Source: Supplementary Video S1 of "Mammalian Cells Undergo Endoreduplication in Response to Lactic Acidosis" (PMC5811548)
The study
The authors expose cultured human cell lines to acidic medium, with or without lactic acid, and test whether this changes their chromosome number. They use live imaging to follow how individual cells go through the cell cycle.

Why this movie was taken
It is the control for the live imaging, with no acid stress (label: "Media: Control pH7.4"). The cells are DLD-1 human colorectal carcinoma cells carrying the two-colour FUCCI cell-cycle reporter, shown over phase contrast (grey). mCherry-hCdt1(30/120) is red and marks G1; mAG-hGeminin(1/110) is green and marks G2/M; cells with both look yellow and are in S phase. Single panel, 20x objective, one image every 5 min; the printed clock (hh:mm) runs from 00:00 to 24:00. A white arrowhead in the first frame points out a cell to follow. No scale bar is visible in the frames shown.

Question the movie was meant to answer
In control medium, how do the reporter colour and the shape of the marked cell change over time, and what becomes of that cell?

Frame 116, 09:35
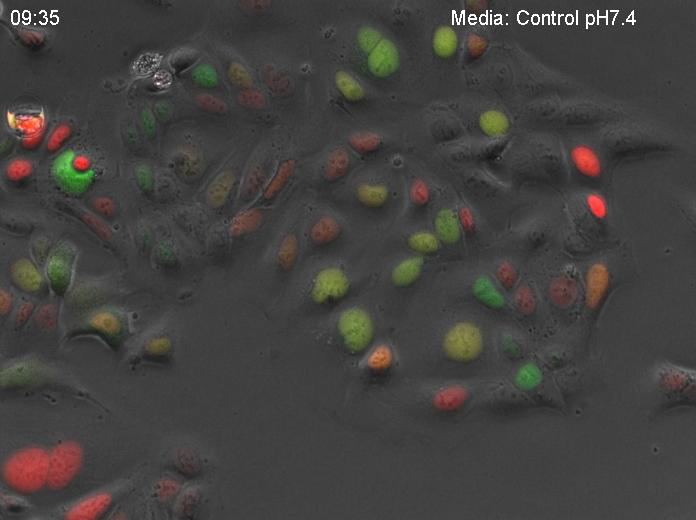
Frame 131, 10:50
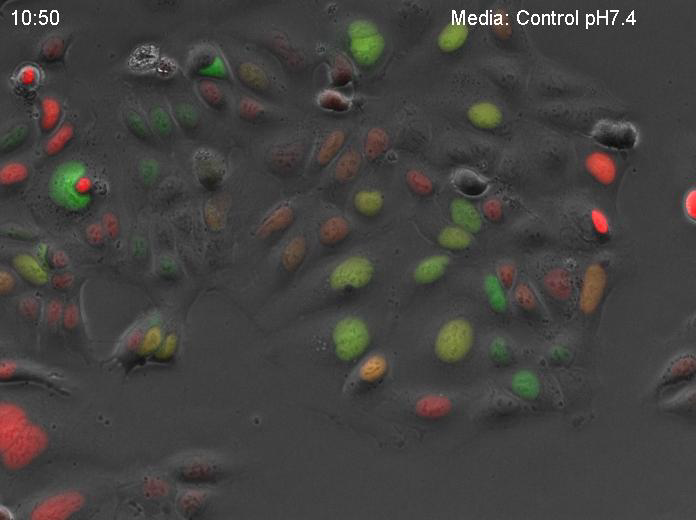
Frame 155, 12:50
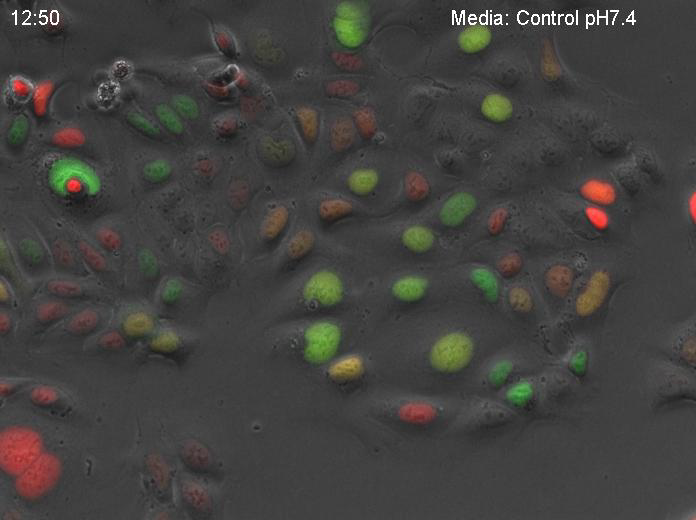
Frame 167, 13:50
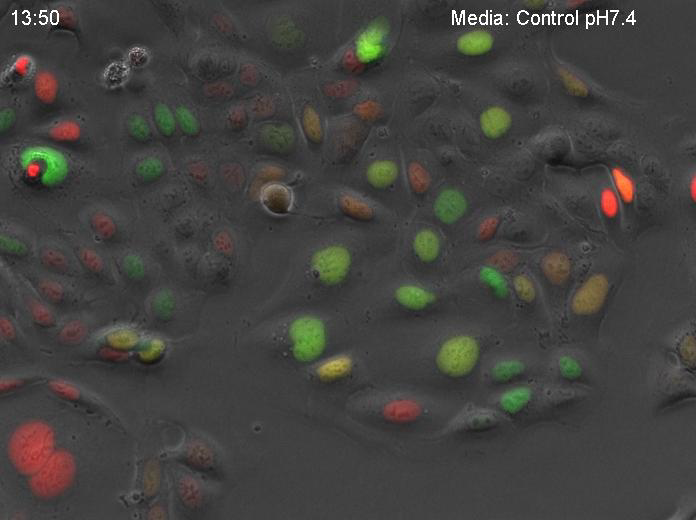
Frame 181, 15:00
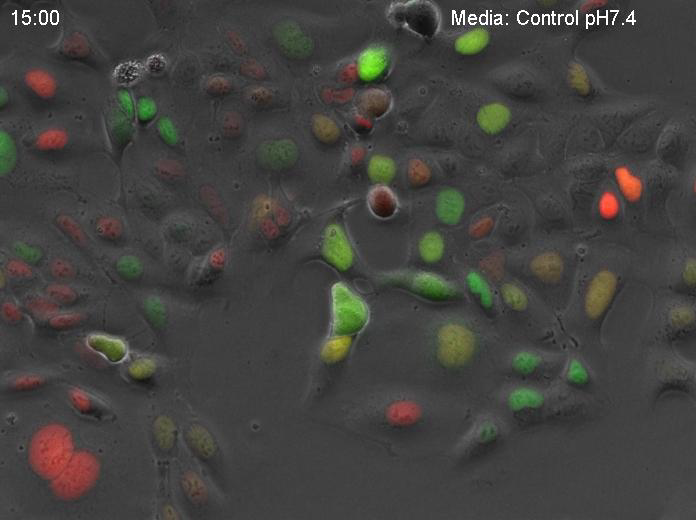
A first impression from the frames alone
Two nuclei come together, enter mitosis as one cell, and leave at least three nuclei. Seen: two bright Cdt1-positive nuclei are pressed together by about 08:20 and stay so for about 11 h. They release reporter together at about 20:05, the cell becomes one tethered sphere by 20:45 and branches by 21:25. Three bright nuclei lie in spreading cytoplasm by 22:15. Inference: a binucleate cell underwent multipolar division, turning a doubled genome into unequal ones in neutral medium. The binucleate state could come from cell fusion or from late furrow regression after the 05:35 division.

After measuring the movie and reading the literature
Two cancer cells merge, then divide three ways
In one case filmed in ordinary medium, a newly born colorectal cancer cell appears to fuse with a larger neighbour, and about 12 hours later the two nuclei enter one shared division that yields at least three daughter bodies.

The tests that would prove this - a membrane marker, a spindle marker and a DNA marker - cannot be run on this movie. What follows rests on one event.

The first reader saw two Cdt1-bright nuclei come together, enter mitosis as one and leave at least three nuclei, and could not tell cell fusion from a failed division. The sequence is real, and the pixels favour fusion.

A giant mononucleate G2 cell rounds up and divides in two at 05:35. Its two daughters stay in view as small, compact nuclei. Reporter roughly balances: about 162 units in the mother, 144 in the two bodies at division, 150-153 in the two daughter nuclei later. The third nucleus slides in from the left edge from about 05:45, already large, without Geminin, and carrying at least 116 units. It does not fit as a product of that division, though sums wander by 10-15%, dip further at envelope breakdown, and its own history is off-screen.

At about 07:40-07:55 a phase line between newcomer and nearer daughter fades, while that daughter's nucleus leaves its sister and closes on the newcomer from 66 to 34 px in 30 min. The line alone is weak evidence, since the same measure hardly finds the sister boundary at f92. The sister stays apart.

The pair then behaves as one cell. The nuclei touch for 12 h. The smaller grows from 890 to about 1,680 px and matches the larger, and Geminin rises from zero in both over the same hours, ending unequal. Their red levels never equalise. Both nuclei are lost by 20:05, and one tethered sphere carries the combined signal. It lobes into several parts by 21:25. By 23:05 three separate red masses hold about 26, 39 and 35% of the reporter; the middle one is bilobed or binucleate. Three-way exit is seen; unequal genomes are not, because reporter share is not chromosome share.

Sparse views of the paper's four other movies showed no second case, which is not evidence of absence. The paper lists fusion among routes to tetraploidy, but the passages and Fig. 4 do not report this event; scoring is division versus endoreduplication, control 100% division.

The phenomenon is known. Untreated MGC-803 and MCF-7 pairs fuse at 0.2-0.4%, and most fused cells divide multipolarly; untreated HCT116 and LoVo showed no fusion by two-colour mixing. This is one well-resolved new case, in DLD-1 with cycle reporters. The decisive test is mixing differently labelled DLD-1 cells with a membrane marker, H2B and centrin.

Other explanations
1. Late furrow regression of the 05:35 division. Predicts that the paired nuclei are sisters. Against: the sisters are the middle and right nuclei, holding 85-94% of the mother's red, and the right one leaves alone. About 0.06.
2. Tripolar 05:35 division with two of three daughters re-merging. Against: two bodies at f68 carry 144 of 162, and the left nucleus is already large at f73 when the daughters are small and compact. For: its arrival within 15 min of the division is a coincidence, and it is first seen only at the edge. About 0.07.
3. Two overlapping separate cells entering mitosis together. Against: both nuclei lost by one frame into one diffuse cloud, one sphere with the combined signal. For: unequal red levels. About 0.03.
4. Cell-in-cell. A visible contrast elsewhere in S1 is a small round red body indenting a green nucleus (f98-165); here both nuclei grow and cycle. About 0.01.
5. Death rather than division at f257-260. Against: smooth bright nuclei re-form and spread for 2 h. Below 0.03, against the division claim only.
6. Illumination, virus-derived reporter or overexpressed Cdt1 fragment favouring fusion: untested; a cause, not a rival description.

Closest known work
Nearest, PMC6721694 (opened at passages): live imaging of MGC-803 and MCF-7; spontaneous fusion of control cell pairs about 0.2% and 0.4%; of fused control cells 70.6% and 90.9% divided multipolarly. Same: unprovoked fusion followed by multipolar division on film. What is left as new: DLD-1, a FUCCI readout of both nuclei, and a newborn daughter joining a giant neighbour - details of one case.
PMC6558479 (opened at passages): HCT116 and LoVo colorectal cells, two-colour mixing; no double-coloured cells without CoCl2, some with it. Endpoint and induced; its untreated result runs against common spontaneous fusion.
Abstracts in search only, not opened: PMC9957731 (giant ovarian cancer cells, several routes), PMC13267767 (multipolar segregation after genome doubling in HCT116), PMC2289843 (near-random segregation in multipolar mitoses), PMC8470238 and PMC7084716 (fusion and hybrid reviews).

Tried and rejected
Failed cytokinesis as the origin (reporter sum and origins disfavour it). Spliced frames or stage jump. The green nucleus with a red body as a second fusion: looks engulfed. Fusion among S4's giant red cells: none seen. Reporter totals as ploidy: clipped in places and not DNA. Unfused sister as S-phase timing control: lost from the segmentation at about f136-146, before any green. Phase profile as proof of membrane loss: misses a sister boundary at f92 and is uninformative at the late, overlapping junction. The top-mass values 92-97 at f282-286 were dropped because the mask merged with a yellow neighbour.

